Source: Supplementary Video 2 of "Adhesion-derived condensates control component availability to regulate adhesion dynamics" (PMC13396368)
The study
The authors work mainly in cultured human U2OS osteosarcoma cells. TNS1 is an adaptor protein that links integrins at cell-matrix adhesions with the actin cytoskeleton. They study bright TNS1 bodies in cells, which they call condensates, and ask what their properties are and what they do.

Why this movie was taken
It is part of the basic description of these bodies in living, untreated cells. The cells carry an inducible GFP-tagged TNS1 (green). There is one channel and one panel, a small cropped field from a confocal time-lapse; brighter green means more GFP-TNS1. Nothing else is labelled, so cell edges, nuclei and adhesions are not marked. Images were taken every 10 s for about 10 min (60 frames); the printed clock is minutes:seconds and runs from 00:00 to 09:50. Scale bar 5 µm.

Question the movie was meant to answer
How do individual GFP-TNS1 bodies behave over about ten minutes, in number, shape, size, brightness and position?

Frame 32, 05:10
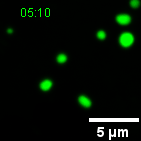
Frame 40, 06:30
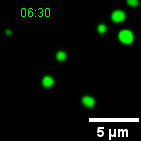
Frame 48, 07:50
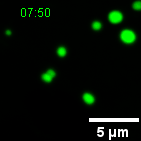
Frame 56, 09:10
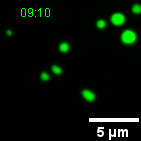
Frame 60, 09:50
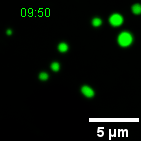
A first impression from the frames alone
Probable fission of a liquid-like TNS1 body inside an untreated cell. Seen: one compact body at 07:10 becomes two lobes joined by a dim bridge, and then two separate bodies by 08:30 to 08:40 that do not rejoin by 09:50. Established: surface tension favours fusion and opposes division of a passive droplet, so division needs external work or a drop in surface tension. Inference: cellular force may limit condensate size, with fusion and fission balancing the count, which goes from nine to eight and back to nine. The split occurs when the border of the GFP-free area is nearby, but a single event cannot establish a cause.

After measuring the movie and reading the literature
One TNS1 droplet splits; paper shows it
One bright droplet of the adhesion protein tensin 1 separates into two in about a minute inside a living cell, which is exactly the event the authors made this movie to show; the movie cannot show what pulled it apart.

One TNS1 body, of nine in the field, separates into two. It is nearly round for the first two minutes, elongated between about 03:30 and 05:10, round again at 06:20-06:30, and then stretches from 07:30. The bridge between the lobes dims steadily, from 177 to 43 grey levels between 08:00 and 08:30, and the products drift to 1.5 µm apart by the end. Visible signal is unchanged through the event, within the limits of a saturated display, and four neighbours stay steady, so focus, bleaching and splicing do not explain it. The body count goes from nine to eight and back to nine as claimed. I saw no second clear fission in four other movies, two of which I only sampled.

Whether this is fission of one continuous liquid is likely but unproven, because no depth information exists. I asked whether the parent could be the two daughters overlapping. At 03:00-03:10 it could not; just before the split one body again fits better; but at 05:50-06:50 two overlapping daughters fit slightly better. The parent had also lost about a quarter of its signal by then, more than its neighbours, which weakens the early misfit as evidence and is itself unexplained. A control shows the method is weak: after a real fusion in the same movie it cannot separate one body from two for roughly 1.5-3 minutes. In a longer movie of untreated cells, touching bodies stay unrounded for about 15 minutes and a row of touching lobes comes apart. Parting of incompletely merged bodies remains a fair rival, at about 30%.

The proposed biology, in which cell force divides condensates and limits their size, is untested. The GFP-free area does advance towards the body, but the lower-right body near the same area stays whole. The paper's inhibitor data concern the ratio of droplet to adhesion area, not division.

The observation is not new. This movie is titled 'Fission of GFP-TNS1 condensates', the text says the condensates split into smaller ones, and Fig. 1D marks this very body under 'Droplet fission'. The legend says 'relaxation', probably a labelling slip. Elsewhere, RNA granules divide at ER contact sites, and p130Cas droplets from focal adhesions are described as undergoing fission.

Fast unsaturated volumetric imaging with ER, actin and microtubules labelled, and fission counted across many cells with and without inhibitors, would decide the open part. As it stands the finding is real, ordinary for its class, and already published.

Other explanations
1. Two touching or stacked, incompletely merged bodies that rotate into the image plane and part. About 30%. FOR: aspect ratio falls from 1.48 to 1.02 and rises again, as a tumbling dumbbell would; the fit at frames 36-42; in frames 46-48 a saturated core shrinks (17, 11, 8 px) as a dim lobe slides out, and two overlapping fixed blobs (errors 4.6-5.3) beat one body (5.0-9.6), although real necking would do the same. In Video 7 three touching lobes present from frame 1 are separate beads by frame 37, two beads join at frame 52 and are apart at 55, and another pair stays in contact at aspect ratio 1.8-2.1 from frame 46 to 61, about 15 min, without rounding (saturated display, so contact may be overstated). AGAINST: the early misfit, and the fit at frames 43-45. The fit has limited power: after the real fusion at frame 20 of this movie, two fixed bodies remain about as good as one for roughly 1.5-3 min, failing clearly only by frames 45-57 (7.8-11.7 against 4.2-5.2).
2. The advancing GFP-free area caused the split. About 10%, overlapping with either reading. FOR: the area grows from about 800 to 3400 px (crop-limited) and its edge approaches the parent. AGAINST: 1 of the 2 bodies near it, the lower-right one, does not split; most growth precedes the split.
3. Focus jump, bleaching, splice or display artefact. Under 3%.
4. Parent fading while two new bodies form. Under 3%: signal is continuous.

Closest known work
PMC13396368 (source, opened): the same event, published as fission; nothing is left as new in the observation. It lacks the force and size-limit inference.
PMC10088059 (opened at passages): nearest outside work. P-bodies and stress granules divide in human cells with ER tubules marking the division site, described as an active process. Same: fission of a membraneless body in living cells. Differs: RNA granules, with a co-labelled structure and a mechanism.
PMC12201949 (opened at passages): p130Cas-FAK-paxillin droplets from focal adhesions show 'fusion and fission'. Same: adhesion-derived condensates. Differs: other protein and cell types; the passages found display coalescence, and state fission in text.
PMC7779554 (not opened, abstract only): review of cytoskeleton and organelle interactions with condensates.
Left as new: only the untested idea that force-driven fission limits TNS1 condensate size.

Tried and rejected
Focus drift, bleaching and splicing: rejected on neighbour signal and frame differences. Deciding fission from stacked bodies by fitting two fixed daughters: not decisive; results go both ways by frame, and the positive control (real fusion at frame 20) stays about as compatible with two bodies for roughly 1.5-3 min. Edge-width profiles after separation were unusable because the line passes through the gap. Video 7 as a repeat: its lobes were visible from frame 1 on a saturated display at 1 min intervals, so it shows parting of touching bodies, not fission of a compact one. GFP-free border as cause: only two bodies lie near it, one split and one did not.

